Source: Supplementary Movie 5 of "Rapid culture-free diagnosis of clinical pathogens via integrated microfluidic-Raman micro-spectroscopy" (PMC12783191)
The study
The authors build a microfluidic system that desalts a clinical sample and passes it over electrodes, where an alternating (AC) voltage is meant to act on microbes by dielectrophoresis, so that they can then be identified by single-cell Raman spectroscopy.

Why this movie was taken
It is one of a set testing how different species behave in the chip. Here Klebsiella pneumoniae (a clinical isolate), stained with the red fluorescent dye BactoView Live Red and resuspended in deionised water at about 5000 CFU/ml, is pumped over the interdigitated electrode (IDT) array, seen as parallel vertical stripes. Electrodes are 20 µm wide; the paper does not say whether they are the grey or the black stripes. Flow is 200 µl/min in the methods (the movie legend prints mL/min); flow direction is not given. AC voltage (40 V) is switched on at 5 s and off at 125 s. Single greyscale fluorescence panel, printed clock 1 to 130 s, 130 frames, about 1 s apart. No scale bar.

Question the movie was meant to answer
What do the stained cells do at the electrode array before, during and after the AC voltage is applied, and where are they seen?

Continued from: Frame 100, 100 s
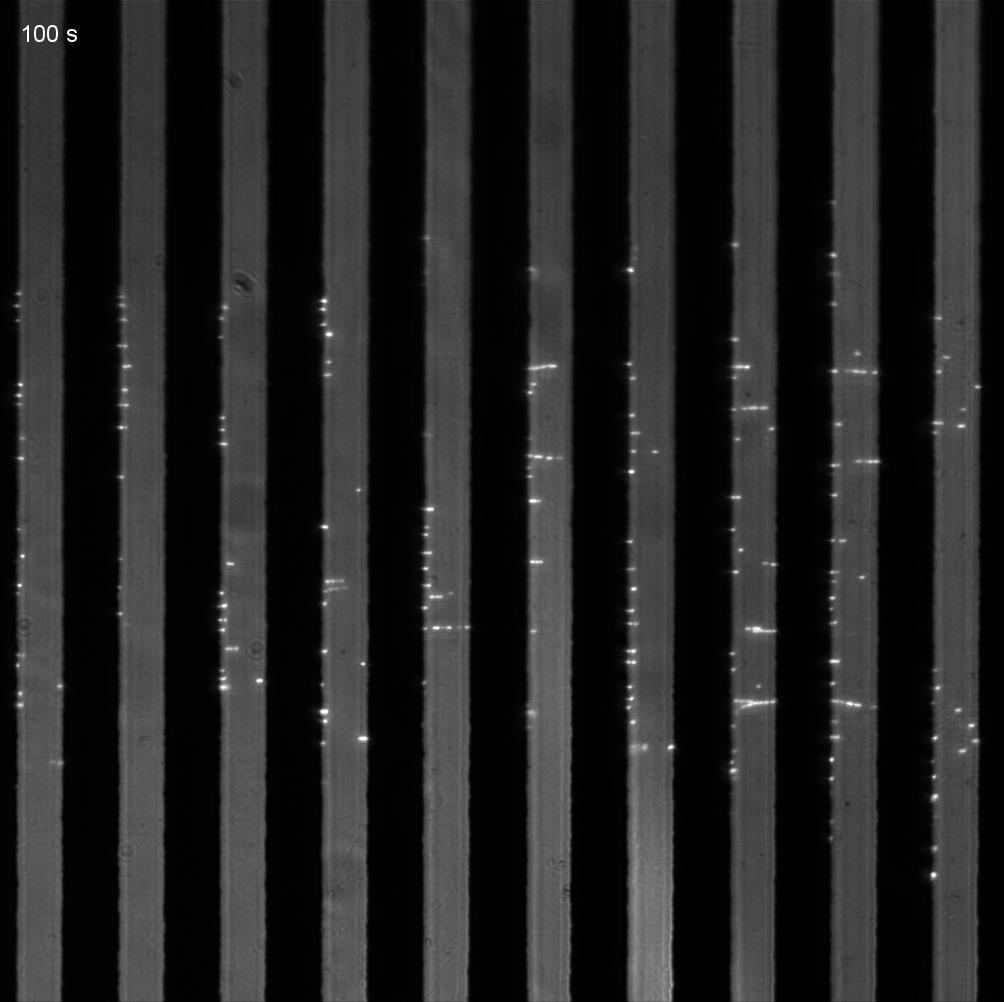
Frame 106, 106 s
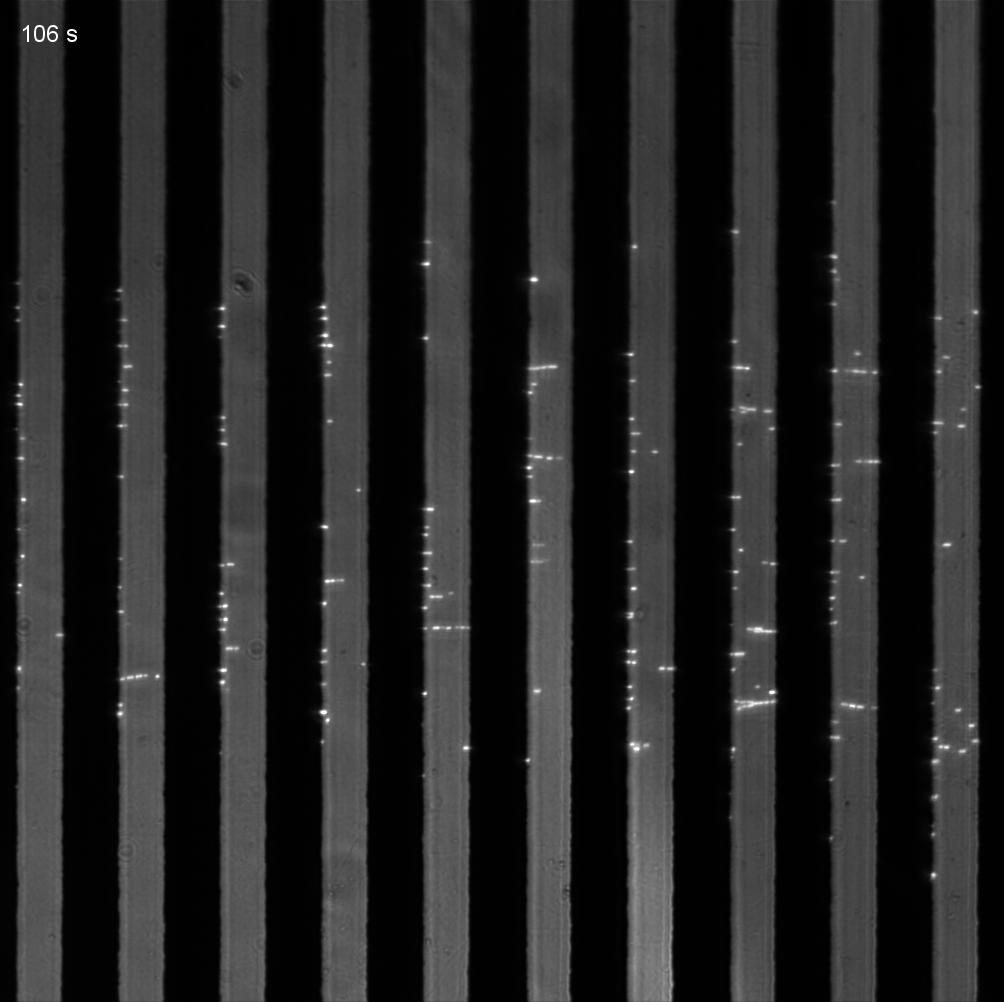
The *Klebsiella* cells settle back to piecemeal turnover over a few seconds after the jolt at 100 s, with the field holding most cells and handing on a few. Losses are highest from 100 to 101 s and fall away by 103 s, which fits a physical disturbance dying down better than a gap in the recording. A bright signal leaves one stripe's facing border after 100 s. By 101 s, bright signals appear slightly off that level on both borders of the next stripe downstream. By 102 s these are gone, and one of similar brightness appears on the facing border of the final stripe. Released cells seem to be recaptured at successive edges, about a second apart and each time a few micrometres toward the same end of the stripes, which again supports the inferred flow direction. The signal on the final stripe is gone by 103 s, so those cells may have escaped the visible array.

A multi-part chain appears on the second-to-last stripe within one second, by 101 s, and persists. Earlier chains grew in steps, so this one probably arrived partly linked, or several released cells were recaptured together.

Losses on the lower part of one upstream stripe roughly offset gains elsewhere, keeping the total near 240. Six seconds is too short to call saturation.

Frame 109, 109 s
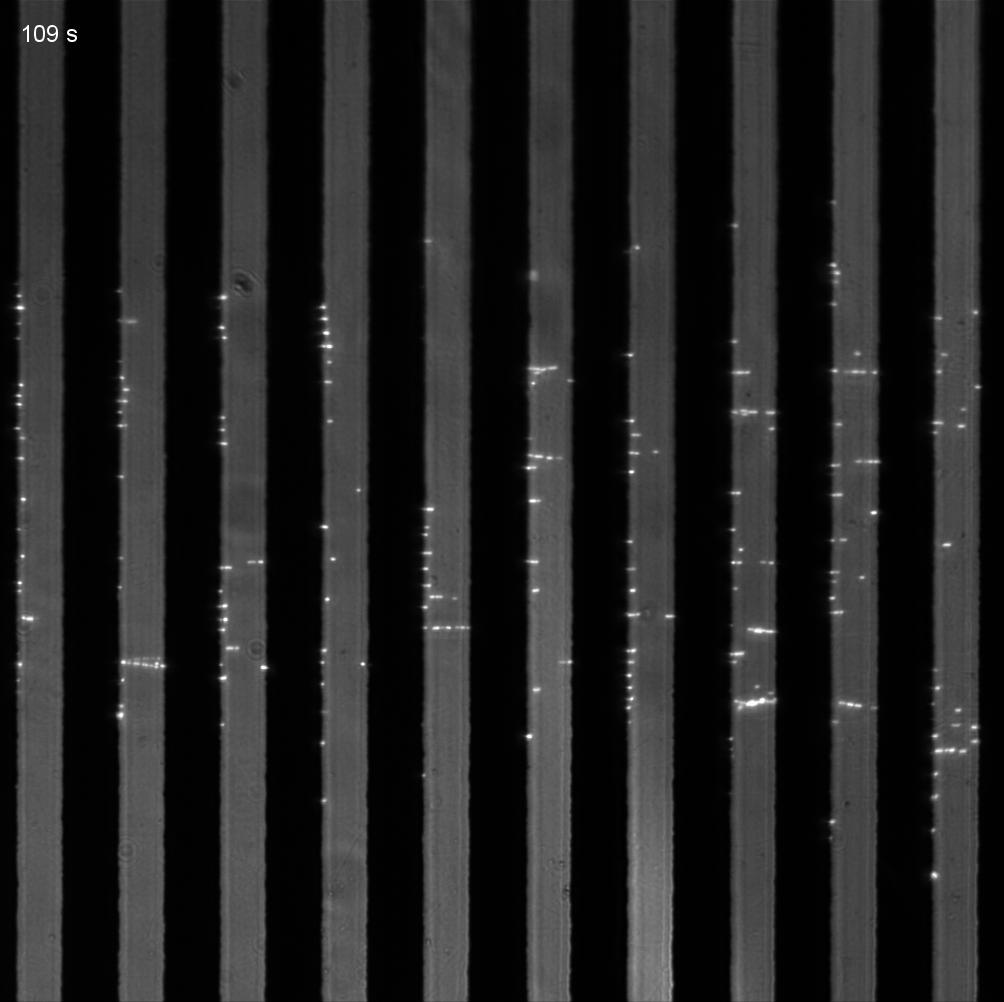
The trapped *Klebsiella* undergo another reshuffle, milder than the one at 100 s. Little changes from 106 to 107 s, but by 108 s several cells and chains have been displaced together, while about seven in ten signals hold. A recurring disturbance, perhaps a pulse in the flow, now fits better than one isolated recording gap, though voltage dips remain possible.

Much of the movement runs along the edges: many displaced signals reappear on the same stripe several micrometres toward the same end, the direction also favoured in the jolt at 100 s. The field pulls cells to an edge but should resist sliding along it only weakly, so a brief oblique or sideways flow could shift cells without freeing them. Some cells do cross. On the final downstream stripe, a signal leaves the facing border after 107 s and one appears at the favoured border by 108 s, and farther upstream a chain breaks up as a pair appears on the next stripe's facing border. Both arrivals are displaced toward that same end.

On the second-to-last stripe, the chain shifts the same way by 108 s, spans the stripe, and has a double row by 109 s. It probably moved partly intact and gained cells, although replacement is possible. The total stays near 235, so losses and captures nearly balance.

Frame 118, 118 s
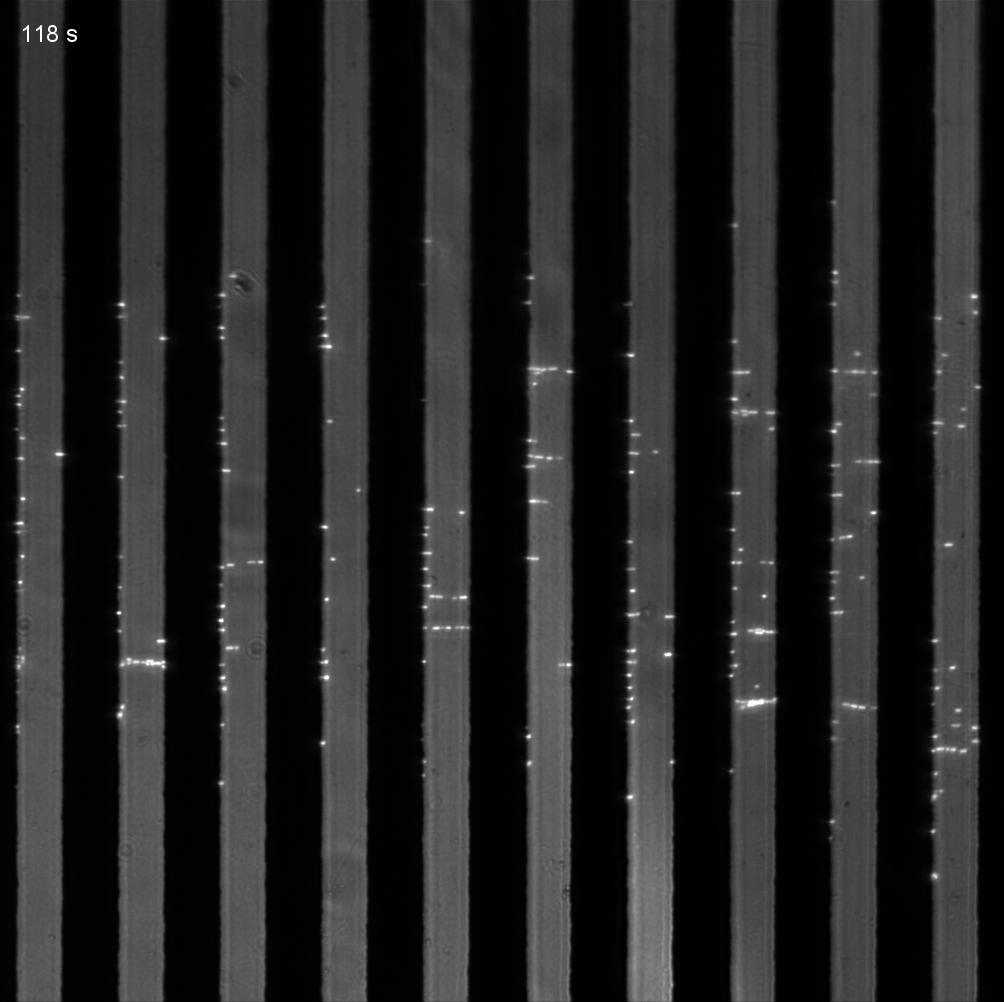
The trapped *Klebsiella* are accumulating again, now against much heavier turnover. Visible signals rise from about 235 to 260 in 9 s, so the pause after the first jolt was not saturation. About six new signals appear each second and about four are lost, whereas losses ran at about one per second before the jolts. Long stretches of border remain empty, so sites are not lacking; released cells being caught again probably make up part of the new signals.

Cells are still passed downstream. By 111 s a pair has left the second-to-last stripe's favoured border and one appears nearly level on the final stripe's. Between 115 and 117 s, two signals leave the facing border of the stripe before these as the chain on the second-to-last stripe thickens and a bright signal appears beside it. Those cells probably joined it, which would make chains traps for released cells. That chain's double row had closed by 111 s, so its side rows come and go.

A bright group on the final stripe vanishes between 113 and 115 s, probably lost downstream.

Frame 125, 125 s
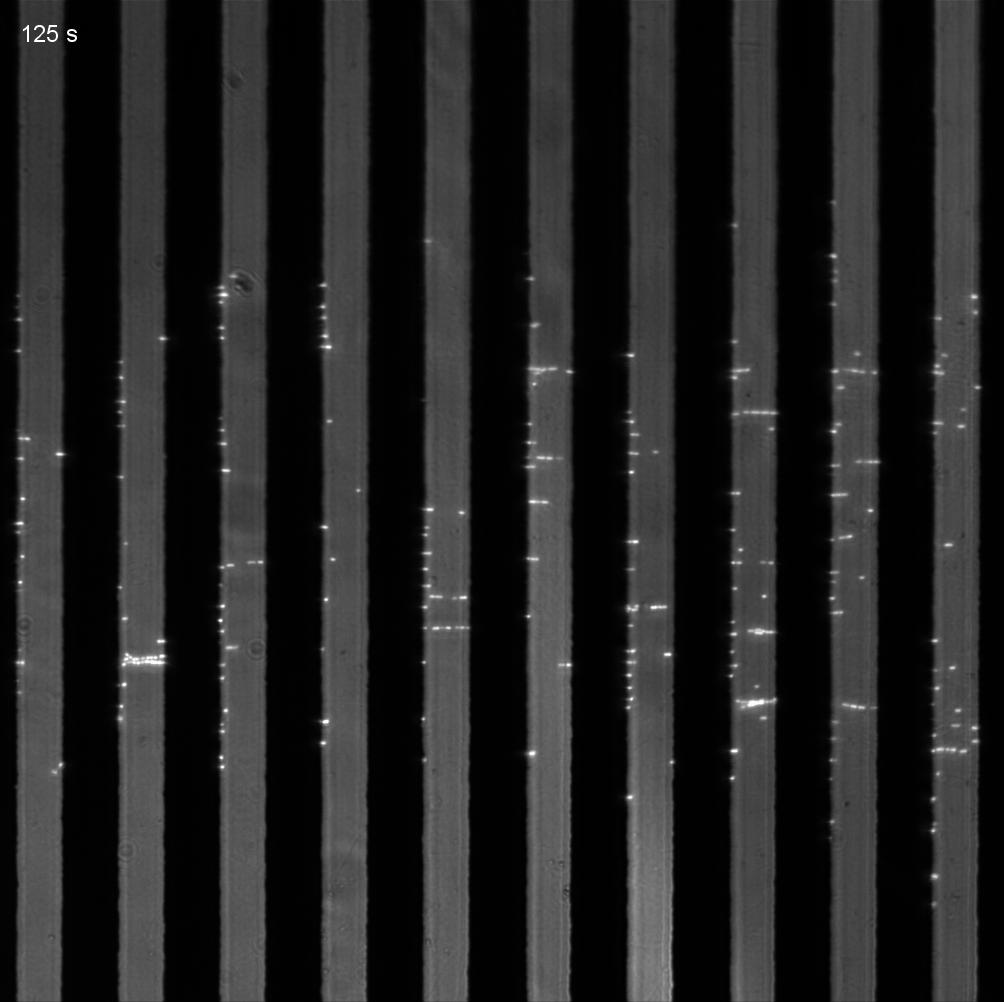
The field still appears to be holding the *Klebsiella* at 125 s, the nominal switch-off: most cells and chains remain in place, with no mass release. The voltage may go off later within this second, so this frame cannot yet test whether holding depends on the field.

Turnover continues, with the total almost level at about 260: new signals and losses both run near five per second, so capture and release now roughly balance. The final downstream stripe loses several favoured-border cells, and the second-to-last loses some near one end. The third-to-last gains cells near that same end by 123 s.

Chains remain good traps. The second-to-last stripe's chain has a double row again by 124 s, while two cells leave the favoured border of the stripe two upstream, at nearly its level, around the same time. They may have joined it, although fresh arrivals are possible. Parallel induced dipoles repel side by side but attract when staggered, which could explain why such rows form and dissolve.

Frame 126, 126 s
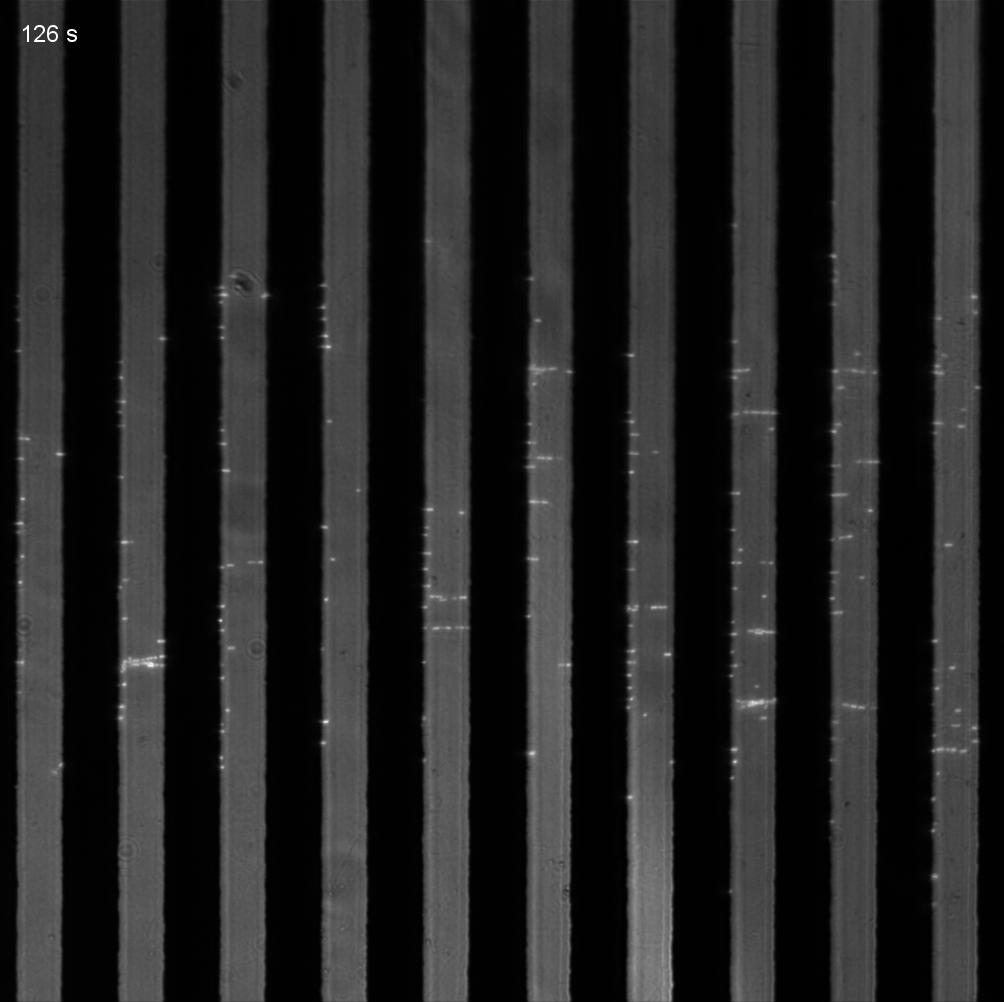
The *Klebsiella* appear to be released together partway through this clock second. Nearly every signal keeps its place but drops to about 55% of its brightness at 125 s, with little spread between cells and no trend across the array, while the stripes stay sharp. Cells leaving roughly halfway through the exposure explain this best; defocus would blur the cells, and dye fading would not be so abrupt. The even dimming means edge cells and chains go almost in unison, as expected if the force holding them vanishes at once. The switch-off therefore seems to fall slightly after the nominal 125 s on this clock.

A few dim new signals also appear, including two on the favoured border of the second-to-last downstream stripe, two on that of the large chain's stripe, and one on the facing border of the third-to-last. They may be last captures before the field went off, or released cells that lodged again.

The chain on the second-to-last stripe changes most. Its two compact rows now splay apart, the upper one tilting. This may be loosening as the dipole attraction ends, but similar forks came and went with the voltage on.

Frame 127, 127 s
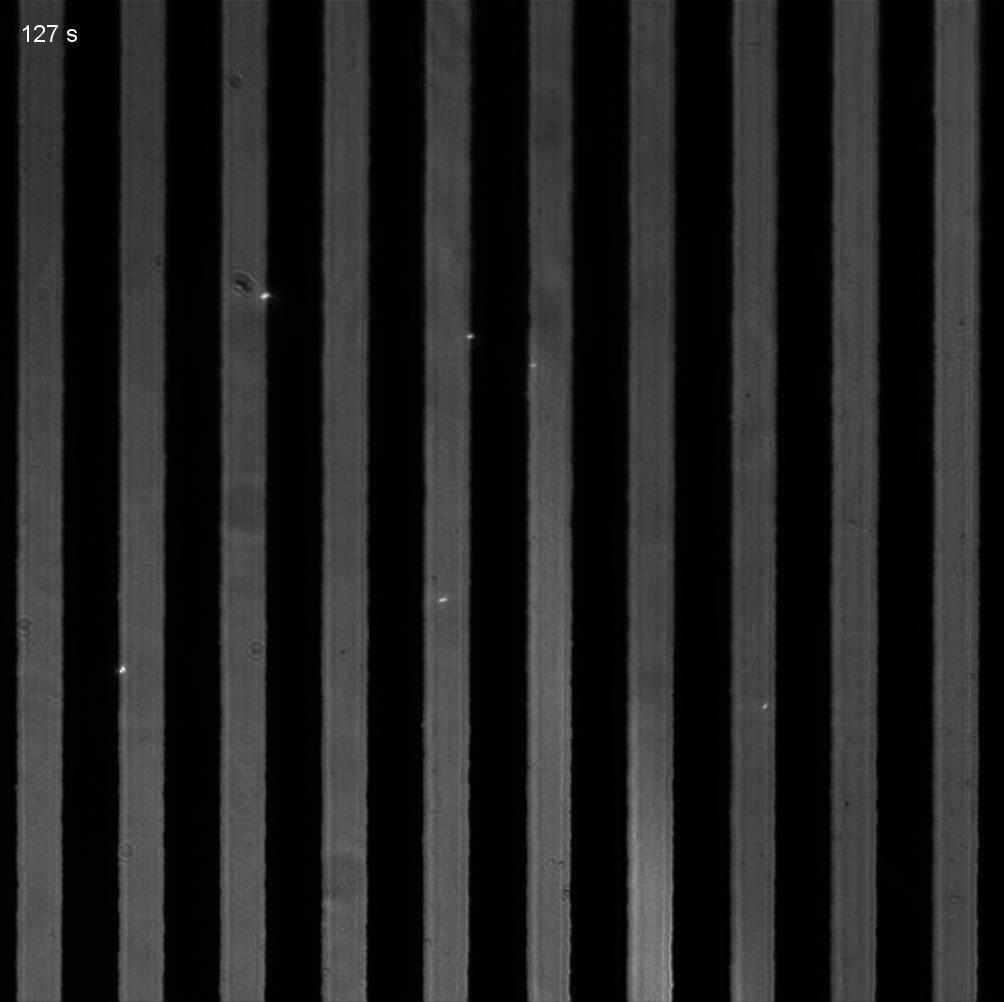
The release of *Klebsiella* is complete: of about 260 signals still in place but dimmed at 126 s, only six remain one clock second later. With the field off, the induced dipoles collapse almost instantly, so cells lose both their pull to the edges and their attraction to each other, and drag probably sweeps them away. Edge cells and chains disappear together, and none is caught in transit, so this step does not show the exit direction. Bleaching would not spare a few bright cells.

Adhesion now looks minor: almost all cells were held reversibly by the field.

Most of the six seem to have lodged during the release rather than stayed behind. One facing-border signal that first appeared, dim, at 126 s now doubles in brightness, as expected if it arrived partway through that exposure while the others left. Another, on a different facing border, is new. Four lie within or close to former chains, and two of these are brighter than what stood at their exact positions before, so those cells probably shifted and stuck as the chains broke up. The one at the large chain's site is tilted, as expected without field alignment.

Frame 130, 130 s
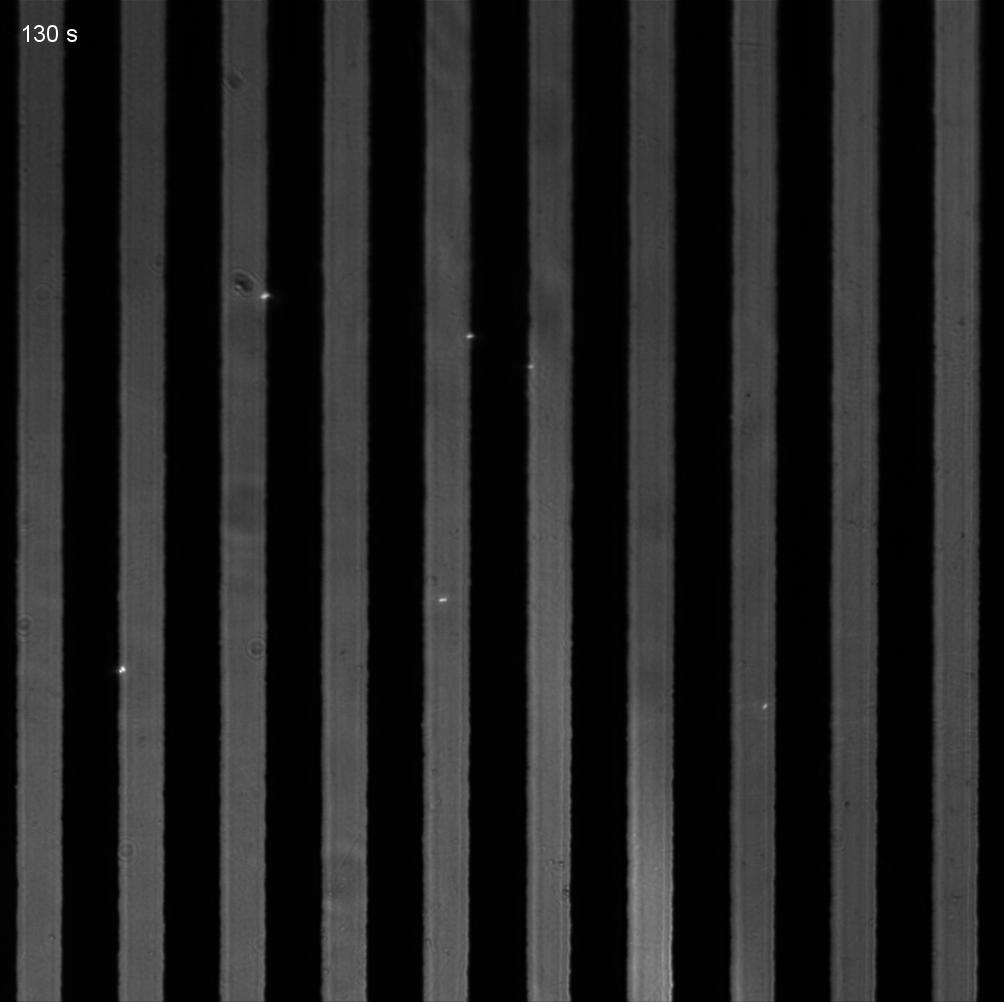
The array stays almost empty of *Klebsiella*: the same six signals persist from 127 to 130 s, and no new cells are caught. At the capture rate seen early under voltage, about 2.5 per second, seven or eight captures would be expected in three seconds. If flow and cell supply continue, their absence supports the field, rather than settling or stickiness, as the main cause of capture. Cells may still pass too fast to register.

The remnants, about 2% of the trapped signals, are probably held by adhesion, perhaps through capsule or other surface contacts with the chip. The two late arrivals on facing borders also stay put, consistent with released cells that snagged. One faint signal on a favoured border shifts about a micrometre downstream by 130 s, perhaps a loosely tethered cell yielding to drag, though this is near the limit of what can be followed.

Overall, capture was largely reversible, which fits positive dielectrophoresis.

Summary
Stained *Klebsiella pneumoniae* are carried in ion-poor water across electrodes, where drag competes with a field that probably pulls polarised cells toward stripe edges by positive dielectrophoresis. No captured cells are visible from 1 to 5 s. They appear on the edges at 6 s and build up steadily: just under 40 signals at 18 s, 115 at 52 s, 155 at 69 s and 215 at 99 s. Most sit on one border of each grey stripe, and released cells seem to hop onward in that direction, so this is probably the downstream border. Cells also line up end to end across the grey stripes, probably through attraction between induced dipoles. At 100 s about half the signals are displaced and extra cells are caught; a milder jolt follows at 108 s, with many cells sliding several micrometres along their edges. Turnover is then heavier, and the total climbs more slowly to about 260 by 118-125 s, when capture and loss roughly balance although long stretches of border remain empty. At 126 s nearly all signals dim together to about half in place, only six remain at 127 s, and these persist to 130 s.

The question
The movie answers this clearly for capture and release. Before voltage, no cell is recognisable at the array (1-5 s). During voltage, cells gather on the grey-stripe borders, mainly one of the two, and in chains across the grey stripes (6-125 s; see 69, 100 and 125 s). At switch-off, nearly all leave almost in unison, probably midway through the 126 s exposure, and no new ones are caught by 130 s.

The mechanism is answered only partly. Timing and edge location fit positive dielectrophoresis, but field-driven fluid flow could contribute. Flow direction is inferred: level matches one stripe onward are about three times as common as one stripe back, and all eight clear crossings within a stripe go toward the favoured border. The same border is favoured in the study's *K. oxytoca* and *K. aerogenes* movies, but no comparable jolts occur there, so the jolts probably belong to this run. Cells over the black stripes may be hidden, and this is one run with brief voltage-off periods. Signals are not exact cell counts.

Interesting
Chains grow on some stripes while nearby border stays empty (100, 125 s). Trapped cells may therefore help to capture others. I am fairly confident of the chaining, less so of recruitment. Varying cell density and voltage, with faster imaging, would test whether arrivals favour occupied sites.

Holding time differs between cells. One signal on an upstream border stays put at 69, 100 and 125 s, through the jolts, yet is gone by 130 s, so permanent sticking is unlikely. Cells may differ in size, membrane integrity or capsule, or that site may be stronger; I cannot tell which. Repeat runs, with a membrane-integrity dye, would separate site from cell effects.

Most of the six remnants seem to have stuck during release, not before it. Two, both on upstream borders, are absent at 125 s, and two of the four in or near former chains are brighter at 127 s than what stood there before. Long trapping at one spot is thus not required for retention, and chain break-up may press cells onto the surface. Six signals make this tentative. Capsule-deficient mutants, varied trapping times and coated chips would test it.

